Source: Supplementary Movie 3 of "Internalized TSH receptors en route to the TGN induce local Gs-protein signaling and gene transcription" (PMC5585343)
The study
The authors use live fluorescence imaging of primary mouse thyroid cells to ask where the receptor for thyroid stimulating hormone (TSH) goes after hormone stimulation, and where in the cell it meets and activates Gs-protein.

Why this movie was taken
It is part of the live imaging of TSH and Gs-protein in the same cell. A wild-type primary mouse thyroid cell was transfected with Gs-YFP, a tagged Gs alpha subunit (green), and stimulated with TSH-594, fluorescent TSH that marks TSH/TSH receptor complexes (magenta). Overlap appears white. TSH-594 was applied for 10 min and washed out before imaging at 37 °C, using highly inclined laminated sheet (HILO) illumination with a 100x objective. Single panel, a close-up of one representative structure. Frames were acquired every 3 s; playback is accelerated (10 frames/s). Some frames in the file may be repeats. No clock or scale bar is visible in the frames supplied, and the scale is not stated.

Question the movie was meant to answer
How are the TSH and Gs-protein signals arranged relative to each other on this structure, and does the arrangement change over time?

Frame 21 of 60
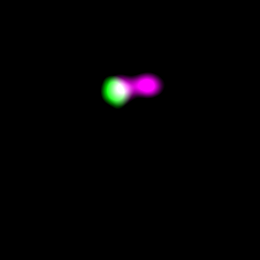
Thyroid cells use the TSH receptor to turn a pituitary hormone into cAMP: TSH binds the receptor, the receptor activates Gs, and Gs alpha stimulates adenylyl cyclase, driving thyroid hormone production. In earlier work on mouse thyroid follicles, TSH receptors internalised with their hormone kept raising cAMP, from a compartment closely associated with Gs alpha and adenylyl cyclase [PMC2718703]. This cell was given TSH-594 for 10 minutes and washed, so the remaining hormone signal should be mostly receptor-bound, much of it probably endocytosed. The experiment asks whether this cargo and Gs-YFP share a membrane, and whether their arrangement lasts.

Here, TSH/receptor complexes form two lobes joined by a thinner bridge. One lobe has little detectable Gs; the other, about as intense as far as the clipped display can show, lies over a Gs-rich domain, on the side facing the first lobe. The far side of that domain carries Gs with little TSH, so leakage of Gs-YFP signal does not explain the overlap. This polarised layout suggests a TSH-carrying vesicle or tubule touching, fusing with or budding from a Gs-bearing membrane, or separate domains of one organelle. The structure is probably near the resolution limit, so blur could create the bridge and some overlap between merely adjacent membranes. Neither marker reports Gs activation, and one frame cannot give the direction of transport.

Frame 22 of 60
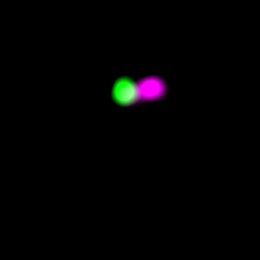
The two compartments stay joined but rearrange within about 3 s: the Gs-bearing domain moves closer to the main TSH/receptor compartment, and the bridge between them becomes shorter and broader. The Gs domain travels further than its partner, so this is more than a shared drift. Despite the closer approach, it carries much less TSH: the strong overlap has faded to a weaker patch, still on the side facing the hormone, while the main TSH compartment looks somewhat larger.

One explanation is that a TSH-carrying tubule or small bud, previously lying against the Gs domain, has drawn back into the main compartment; receptors could also have diffused along a continuous membrane. Tilting out of focus, or a delay between channels if they were recorded sequentially, could also reduce the overlap. Simple blur between neighbours now explains the earlier strong overlap less well, since bringing them closer should have increased it. Their contact persists, but the amount of shared signal is labile.

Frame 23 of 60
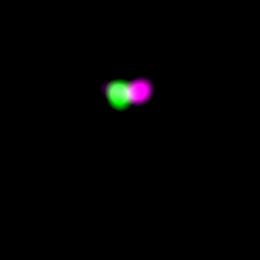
The TSH/receptor compartment closes in on the Gs-bearing domain. Both move the same way, but the TSH compartment travels roughly twice as far, so the bridge gives way to a broad, direct contact. Overlap is strongest at this junction, and some Gs signal now reaches into the near side of the TSH compartment. Blur between such close neighbours could account for part of that.

Blur explains less well the weaker TSH signal now crossing the Gs domain, with a faint patch protruding beyond its far side. The lower part of the domain stays TSH-poor, so the hormone is not mixing evenly. A TSH-bearing tubule running across the Gs membrane, or a second small carrier passing behind it, would fit better than uniform spread after fusion. The main TSH compartment is smaller and rounder, consistent with cargo leaving it, though a focus change could do the same. The withdrawal suggested earlier was therefore brief, if it happened: TSH access to this Gs domain fluctuates within seconds.

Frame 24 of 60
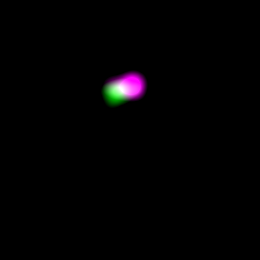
The Gs-bearing membrane now extends deep into the TSH/receptor compartment, making this the most extensive overlap of these four frames. Both domains shift the same way and their centres draw only slightly closer, yet Gs signal reaches past the middle of the TSH compartment, while the Gs domain's outer part dims. Blur alone would not readily produce that one-sided shift. Gs has probably spread along a shared membrane, or a Gs-bearing tubule has slid over or under the TSH carrier; Gs alpha could also exchange through the cytosol. Some dimming could reflect a focus change.

TSH also runs as a faint band along one edge of the Gs domain, joined to the main compartment. This favours a TSH-bearing extension over the separate second carrier considered earlier. The two ends remain TSH-rich and Gs-rich, so any fusion has not led to complete mixing, and the overlap still does not show that Gs is active.

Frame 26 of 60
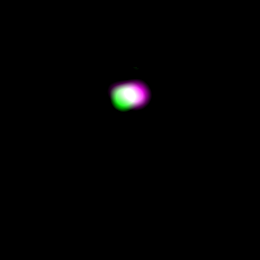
The two domains part partially and then re-engage, so the deep overlap seen earlier was not the start of steady mixing. At first the TSH/receptor compartment shifts away while the Gs domain stays put; Gs retreats to a narrow junction and the TSH band along its edge disappears, although the TSH body still tapers toward Gs. Within about 3 s the Gs domain then moves onto a nearly stationary TSH compartment, giving the broadest overlap so far, while TSH returns along the same edge and the outer TSH compartment dims.

This reversal weakens the idea of one-way Gs spread after fusion. The domains take turns moving, which a rigid pair drifting together would not do. Two loosely tethered membranes, or one deformable membrane whose ends are pulled independently, fit better. The axis joining the domains also tilts and returns, and rotation in depth could itself alter the overlap. Display saturation may exaggerate the shared core. Gs-rich and TSH-rich sides persist, so contact is sustained while the shared area fluctuates.

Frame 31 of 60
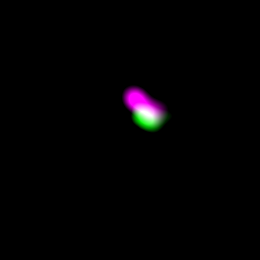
The TSH and Gs domains first draw apart without separating, then abruptly reorganise while staying in contact. Over about 9 s the TSH compartment becomes compact, its extension over Gs thins to a faint tail, and the strong overlap shrinks to a narrow junction; Gs also dims, so some of this loss may be a change of focus. Overlap then partly recovers. In the last 3 s or so the Gs domain swings by roughly 100° around the main TSH compartment, travelling about its own diameter while the TSH body barely moves. A second TSH-rich lobe, continuous with the main body, now lies along the Gs flank.

The TSH body therefore behaves like a pivot in this step. A Gs-bearing membrane tethered to it, perhaps pulled by a motor on another microtubule track, could carry TSH membrane with it. Fast rotation, or a different Gs carrier arriving between exposures, remains possible. Overlap is again strongest at the interface, while the TSH-rich and Gs-rich ends persist, so contact outlasts the reorientation without complete mixing.

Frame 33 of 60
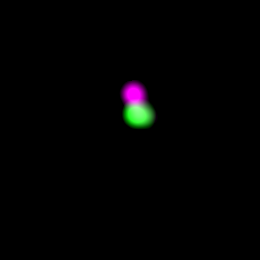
TSH/receptor cargo overlaps most of the Gs-bearing domain briefly, then most of that signal fades while the two stay joined. In about 3 s the Gs domain shifts onto the second TSH lobe that lay along its flank, so moderate TSH now fills the Gs core, with a faint TSH rim beyond its far edge, while Gs extends a short point to the side. About 3 s later the main TSH compartment is round again. The Gs domain has swung partway around it and become broader and rounder, and the second lobe has swung with it, about 40% dimmer but still centred over Gs.

The TSH body moves less than Gs, which supports its role as a pivot. The centres hardly move apart, so separation cannot explain the lost overlap. Because the weakened lobe follows Gs rather than returning to the main body, it looks attached to the Gs side; receptors may drain from it through a continuous membrane, or it may tilt out of focus. A focus shift might also enlarge the Gs domain.

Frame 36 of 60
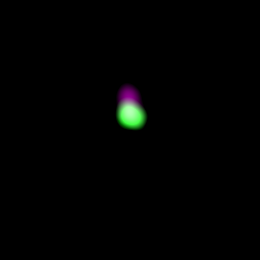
TSH/receptor cargo strengthens over the Gs-bearing membrane while the main TSH compartment fades much more. Within about 3 s that compartment loses its intense core, while the TSH lobe associated with Gs brightens, covers half of the Gs domain and protrudes beyond one flank. About 3 s later the protrusion is gone and a faint TSH edge lines the opposite flank, with the strongest overlap shifted to that side. By the end, moderate TSH fills the Gs core and is at least as strong there as in the fading TSH-rich end.

The gain over Gs is less than half of what the main body loses, and the structure's summed TSH falls by about a third, so receptor flow toward Gs cannot be the whole explanation. Gs does not dim in step, so whole-structure defocus is unlikely, but the TSH end alone could have tilted out of focus, and a loss this abrupt does not look like gradual bleaching. The TSH-rich pole is therefore less stable than it seemed, although a Gs-poor TSH end and a TSH-poor Gs margin remain. In the last step Gs again swings sideways around an almost stationary TSH end.

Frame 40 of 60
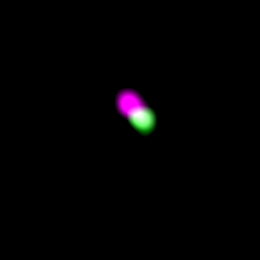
The TSH/receptor compartment regains its intense core, so the depletion I described earlier was temporary and should not be read as lasting cargo transfer. For roughly 9 s its TSH stays weak or only partly recovers, while the smaller TSH lobe stays with the Gs-bearing domain but changes its place on it: it first shows beyond one flank, then lies within the Gs outline, then protrudes along the opposite flank and past the far end. Within the last 3 s or so the protrusion is gone, leaving a TSH taper over Gs, and the main compartment brightens sharply.

Summed TSH rises by about 80% in that step, in both the main body and the junction, which is more than the small lobe could supply. The TSH end therefore probably tilted back into focus, although arrival of another TSH carrier is possible. The Gs domain becomes smaller and its outer end dims, which also fits a tilt. Overlap is again strongest at the interface, with TSH-rich and Gs-rich ends restored: the polarity is recurrent rather than lost.

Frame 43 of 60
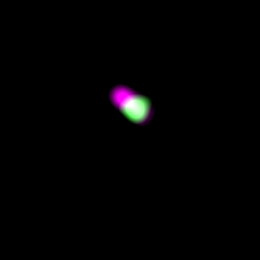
The pair repeats its cycle of TSH withdrawal and return. For about 6 s the contact loosens slightly: the TSH/receptor compartment keeps its intense core, while the Gs-bearing domain rounds up and its outer side becomes almost free of TSH, leaving a weaker overlap near the junction. Within the next 3 s or so, TSH fills most of the Gs core and a faint TSH rim appears beyond its far edge, as the main TSH core shrinks.

The Gs domain also moves about twice as far as its partner in that step, so the two close up. Proximity and blur could strengthen the junction, but not readily place TSH beyond the far side. A TSH-bearing tubule reaching across or around the Gs membrane fits better, probably supplied from the main body; tilt in depth or a second small carrier remains possible. Since the TSH-rich and Gs-rich sides survive again, this looks like recurrent access across a lasting contact rather than progressive mixing.

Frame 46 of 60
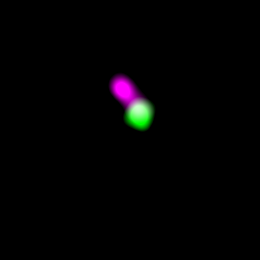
The pair goes from one of its deepest overlaps to a stretched state within about 3 s, yet a TSH-bearing bridge still links the two domains. First the faint TSH rim beyond the Gs domain disappears, TSH remains along one flank, and the main TSH core recovers. The Gs domain next reaches well into the TSH compartment while a faint TSH edge lines the opposite flank. Then the centres move abruptly apart, mostly because the TSH body shifts; it elongates toward its partner, and overlap weakens to the near half of the Gs domain.

A membrane tether pulled taut, perhaps by motors acting on one or both domains, would explain the bridge and elongation. This supports linkage over chance contact, although blur between separate vesicles or rotation into the focal plane could mimic it. The bridge contains little detectable Gs, so it is probably TSH-compartment membrane. The layout resembles the first one described, which supports reversible contact rather than progressive mixing.

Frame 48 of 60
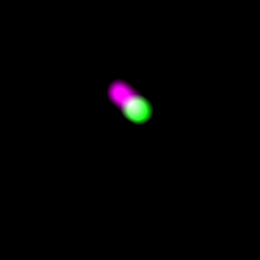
The tether between the two domains goes slack or shortens, and the stretched pair becomes a compact, joined one. Over about 3 s both domains move toward each other, the Gs-bearing one somewhat further, and the TSH bridge is replaced by direct contact. TSH over the Gs domain nevertheless falls to a weak, fairly even level, and the main TSH compartment shrinks too. Proximity alone should have raised the overlap, so TSH membrane was probably partly out of focus or had briefly slid off the Gs surface.

In the next 3 s or so the pair drifts together with little change in spacing. The TSH core recovers and extends toward its partner, producing strong overlap at the interface, while the outer Gs margin stays TSH-poor. TSH rising in both places fits a tilt back into focus better than transfer from one domain to the other. Recoil of an elastic membrane link could explain the approach, as could a motor releasing its pull. The recovered polarity again argues against progressive mixing.

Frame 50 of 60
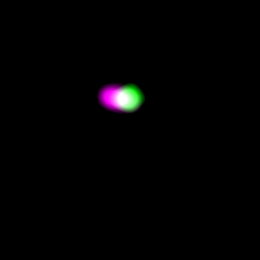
The TSH and Gs domains engage deeply, then rotate as a joined pair, with overlap persisting through the turn. For about 3 s they hardly move: the TSH/receptor core enlarges, TSH gathers at the junction and along one Gs flank, and a faint wedge of Gs enters the TSH body while the outer Gs side dims. Within the next 3 s or so the axis joining them swings by roughly 45°, the pair shifts sideways and their centres close up. The strongest overlap now spans the junction, with faint TSH along the opposite Gs flank.

Both domains move, in partly opposing directions, so this turn is centred nearer their junction than on the TSH body, unlike the earlier swing. A firm tether or shared membrane pulled by motors would explain this; passive tumbling is also possible. The flank switch fits a flexible TSH extension, but roll in depth could mimic it. The hormone-rich and Gs-rich ends persist, so deep contact again stops short of complete mixing.

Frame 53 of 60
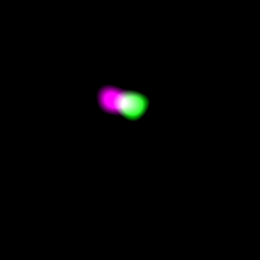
TSH/receptor membrane briefly reaches right across the Gs-bearing domain as the pair swings back, then the polarised layout returns. Within about 3 s the joining axis turns back by some 45°, undoing the previous turn, and the Gs domain shifts toward the TSH body and loses about a quarter of its signal. The main TSH core shrinks, and TSH forms an elongated band that passes through the Gs domain and emerges well beyond its far side. TSH now lies on both sides of Gs, with little TSH only along one Gs flank. Blur from a neighbour cannot readily explain such a protrusion, so a TSH-bearing tubule or lobe lying across the Gs membrane fits best, although a second carrier or rotation in depth, which the Gs dimming would also fit, remains possible.

About 3 s later the protrusion is gone, the axis has turned partway forward again, the TSH core is large and intense, and the domains have moved apart. Over the last 3 s Gs brightens and broadens while overlap stays concentrated at the junction. Tubule retraction could return TSH to the body, with refocusing adding to both signals. Even this extensive contact therefore reverses without lasting mixing.

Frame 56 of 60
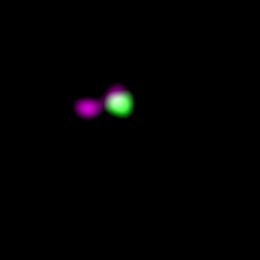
The TSH/receptor compartment is stretched into two clearly separate but connected lobes, one of which stays with the Gs-bearing domain. For about 6 s the pair remains joined: overlap at the junction weakens, then partly recovers, while the TSH core grows and the Gs domain narrows. A smaller TSH lobe already lies over Gs through this time. Within the next 3 s or so, the main TSH body moves more than twice as far as Gs in roughly the same direction, opening a gap, and dims markedly. The smaller lobe travels with Gs, keeps about the same strength and shifts toward one flank, so it now shows beyond the Gs edge; a faint TSH bridge still links it to the main body.

The lobe is therefore not newly formed. Pulling a two-lobed TSH membrane apart while one lobe stays anchored to Gs would explain the gap and the bridge, with motors probably supplying the force. It could be an early fission attempt, but the bridge is unbroken. The main body's dimming has no matching gain in the lobe, so a focus change probably contributes; a second carrier is also possible. Local TSH membrane can thus sustain contact with Gs even as the larger compartment moves away.

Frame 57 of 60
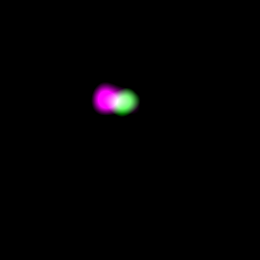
The stretched TSH/receptor compartment closes up again, so the possible fission attempt I raised did not go through. Within about 3 s the main TSH body moves back toward the Gs-bearing domain, about five times as far as Gs shifts, and closes the gap. It returns almost exactly to where it lay before the excursion, and its intense core returns too. The smaller lobe no longer stands clear of the Gs flank, but it persists as a weaker TSH shoulder over Gs, with a faint TSH edge on that flank. The simplest reading is that the main body sprang or was drawn back after a brief pull, rather than two lobes merging into a new one. Release of tension on a continuous TSH membrane would do this. Refocusing could explain much of the brightening, and a new carrier cannot be excluded.

Overlap is again strongest at the junction with the main body, and only a trace of TSH lies beyond the far side of Gs. The TSH-rich and Gs-rich ends therefore recover once more, supporting lasting contact with a brief, reversible stretch.

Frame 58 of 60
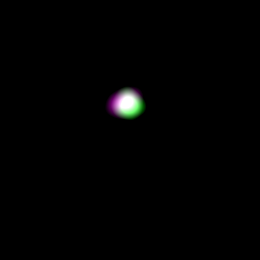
The TSH/receptor compartment collapses onto the Gs-bearing domain, giving probably the most complete overlap described so far. Within about 3 s the TSH body moves roughly three times as far as Gs, continuing its approach from the previous step, and the two centres nearly coincide. TSH over Gs rises by about 40%, and only a small part of the TSH signal now lies outside Gs. The former TSH-rich end is a dim margin, so the polarity I called restored is largely lost for the moment. Faint TSH also protrudes beyond the opposite Gs flank, while the remaining outer Gs margin stays TSH-poor.

TSH membrane sliding over or under the Gs domain, perhaps drawn in by a shortening tether, fits this. The pair could equally have turned end-on, stacking the two domains in depth. Total TSH falls by about a quarter while Gs brightens by about as much, which a turn in depth or clipping of stacked signal could produce and sliding in one plane would not. Fusion would also bring the signals together, but the unmatched TSH and Gs margins show that mixing is not complete. The saturated core hides how the two are arranged inside it. Earlier deep contacts reversed, so this one need not be final.

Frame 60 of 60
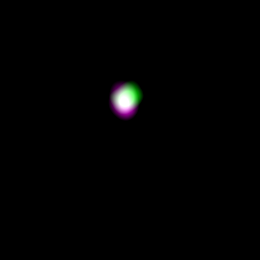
The TSH/receptor and Gs domains stay fully engaged for about 3 s more, then begin to re-polarise as the joined pair turns. In the first step the shared area hardly changes, but the TSH core enlarges and the shared core becomes larger and brighter, with Gs reaching across to the far edge of the TSH body; TSH-rich margins remain on two sides and a TSH-poor Gs margin on another. In the next 3 s or so the shared core shrinks, TSH elongates around one Gs flank, and a TSH-rich end re-emerges. The axis joining them now differs by roughly 70° from when they last stood clearly apart, although it is poorly defined while the centres nearly coincide.

A TSH membrane wrapped partly around the Gs domain fits, turned by motors or passive tumbling; roll in depth could mimic it. Substantial overlap remains at the end, so this last approach has only partly reversed. Across the frames described, the domains stay closely associated while their shared area fluctuates, giving TSH receptors repeated opportunities to meet Gs. Whether they share one continuous membrane, and whether Gs is activated there, this movie cannot show.

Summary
TSH-bound receptors activate Gs alpha, which drives cAMP production. In thyroid cells, internalised receptors keep signalling [PMC2718703], and later work places Gs activation in retromer-coated compartments on the way to the trans-Golgi network [PMC12203925]; no organelle marker identifies the membranes here. Times are nominal, at 3 s per frame. TSH is usually two-lobed: a main body, and a lobe over or beside a Gs-bearing domain. Before the frames described in the notes, overlap is already deep (0–12 s), shrinks to edge contact at 24 s, and shows two linked TSH lobes, one on Gs, at 30–45 s. The structure then travels quickly, about one domain width per frame (45–60 s), and mostly jostles in place afterwards. From 60 s the two are polarised and joined. They overlap deeply by 75 s, and around 90 s Gs swings about 100° around the TSH body. TSH over Gs then strengthens and weakens (about 93–126 s), the pair stretches and recoils (135–141 s), and polarity is clear again by 156 s. The TSH lobes are pulled apart at 165 s and close up by 168 s. Overlap is deep at 171–174 s and has only partly reversed by 177 s. A tethered or deformable TSH-bearing membrane probably explains this, but rotation and focus changes could contribute.

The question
The movie answers partly. TSH and Gs usually form adjacent, polarised domains: a TSH-rich end, a Gs-rich end and strongest overlap between them (frames 21, 43, 53). The arrangement changes within seconds, from stretched (21, 46, 56) to deeply overlapping (26, 58–60), and the axis joining the domains reorients (31, 50, 60). The first and last few frames overlap about equally and the contacts between them mostly reversed, so I see no steady progression to complete mixing. The movie does not show whether the domains share one membrane, or whether Gs is active, because the structure is probably near the resolution limit, bright cores are saturated, the dim background is cut to black so weak TSH or Gs would be hidden, and the channels may not be simultaneous. It shows one structure.

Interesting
First, TSH-rich and Gs-rich ends mostly recover after deep contact. This could mean two tethered membranes, or a diffusion barrier within one. I am fairly sure of the recurrence, unsure of the cause. Photobleaching one end, with correlative electron microscopy, would test continuity.

Second, one TSH lobe tends to stay with Gs, even when the main body is pulled away (frames 33, 46, 56). The flank arms may be this lobe shifting sideways on Gs, rather than tubules growing and retracting. It could be a docked carrier or the neck of an incomplete fission. I am moderately sure of the two lobes, unsure what they are. Faster simultaneous two-colour super-resolution imaging, with retromer depletion or dynamin inhibition after uptake, could test it.

Third, the structure moves in bursts and reorients abruptly, perhaps because motors pull on it, which could make receptor–Gs encounters intermittent. I am sure of the apparent motion, though with nothing else in view I cannot exclude movement of the cell or stage in the early run; I am unsure of the mechanism and least sure of a signalling effect. Three-dimensional tracking with nocodazole or dynein inhibition would test the motion; an active-Gs sensor such as Nb37 could show whether activation follows overlap.

